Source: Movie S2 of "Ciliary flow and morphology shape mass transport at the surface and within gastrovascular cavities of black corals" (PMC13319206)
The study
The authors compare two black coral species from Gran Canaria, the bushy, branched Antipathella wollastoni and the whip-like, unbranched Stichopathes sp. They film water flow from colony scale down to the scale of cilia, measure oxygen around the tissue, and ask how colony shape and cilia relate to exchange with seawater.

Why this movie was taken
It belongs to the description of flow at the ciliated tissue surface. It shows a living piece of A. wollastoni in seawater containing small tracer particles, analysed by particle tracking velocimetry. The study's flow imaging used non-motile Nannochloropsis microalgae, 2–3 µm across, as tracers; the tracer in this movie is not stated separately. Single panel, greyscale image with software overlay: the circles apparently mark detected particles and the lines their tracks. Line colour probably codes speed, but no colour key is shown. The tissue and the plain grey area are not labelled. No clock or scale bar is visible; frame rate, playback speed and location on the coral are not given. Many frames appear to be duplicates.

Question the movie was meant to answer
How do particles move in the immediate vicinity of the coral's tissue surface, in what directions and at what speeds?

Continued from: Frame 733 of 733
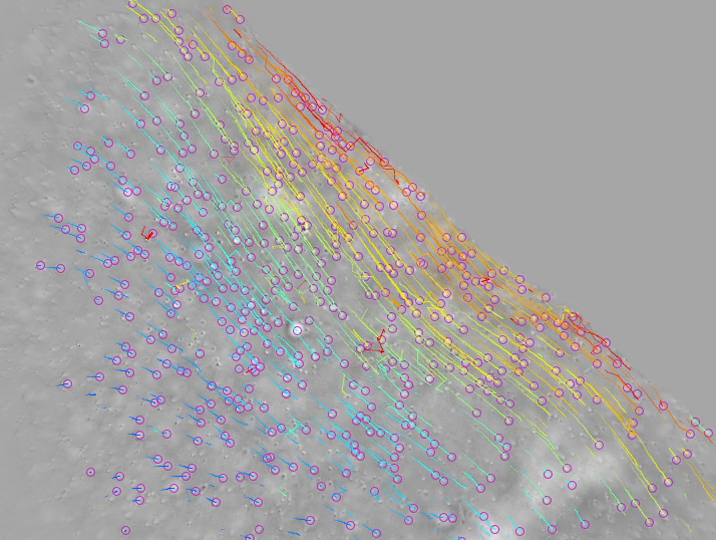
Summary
The coral piece, probably through cilia beating on its epidermis, drives a sustained one-way current along its surface. Viscosity passes this motion outward, so speed falls with distance. The stream was already established at frame 1, and tracer displacements confirmed its direction by frame 47. Slow outer water crept toward the tissue, turned downstream and sped up. One bright particle approached until about frame 301, then ran along and slanted away, moving about one and a half times as fast by frame 733 though no closer to the tissue. Faster layers often slanted away from the tissue. A large midstream particle moved about three times as far as a bright outer pair from frames 171 to 395.

Fast tracks beside the upstream margin thinned by frame 533 and returned by 593 without a clear change of pace farther out, so tracer supply probably varied, not ciliary effort. Once repeated frames are allowed for, midstream speed stayed within about 5% to frame 733. This probably moves seawater past the coral, but cilia, oxygen and wastes were not visible.

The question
The movie answers partly. Direction is clear: particles near the tissue run one way along it, outer particles approach obliquely, and none that I could follow reversed (frames 47, 125, 353, 733). Relative speed is also clear: tracers in the fast band beside the tissue move about six times as fast as the remotest ones, with a graded fall between (frames 87, 171, 395, 691). Motion is not uniform along the coral: at equal distance from the tissue, midstream and outer-stream water runs about a fifth faster in the middle of the view than at its upstream end, then slows slightly beyond. Absolute speeds cannot be given without a scale, clock or colour key. Depth motion and the innermost layer are unresolved, and jagged tracks are probably linking errors.

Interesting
First, the current shows no pulsing or reversal, yet the particles it takes in accelerate. Many cilia beating out of phase could give the steady drive, and entry into it the acceleration. I am confident of both at this sampling, but only moderately that cilia cause them. High-speed imaging of the cilia, and reversible ciliary arrest with external flow excluded, would test this.

Second, inward-creeping outer water meets outward-slanting stream layers, and the speeding up does not carry all of it away in the plane seen. Some water therefore probably leaves in depth. The stream could be open entrainment, bringing fresher water, or one limb of a larger vortex, returning some used water. In a stony coral, ciliary vortices evened out surface oxygen without changing overall flux (PMC7200650), so strong flow need not mean more exchange. The convergence is fairly sure, its cause is not. Wider-field, three-dimensional tracking with dye or oxygen imaging could separate them.

Third, none of the bright particles I could follow outside the fast layer reached the tissue. Pumping may therefore serve exchange or cleaning more than direct particle capture. Confidence is low, because contacts at the surface are unresolved. Tracking labelled food and inert beads to the epidermis and to polyps, with and without beating cilia, would test it.

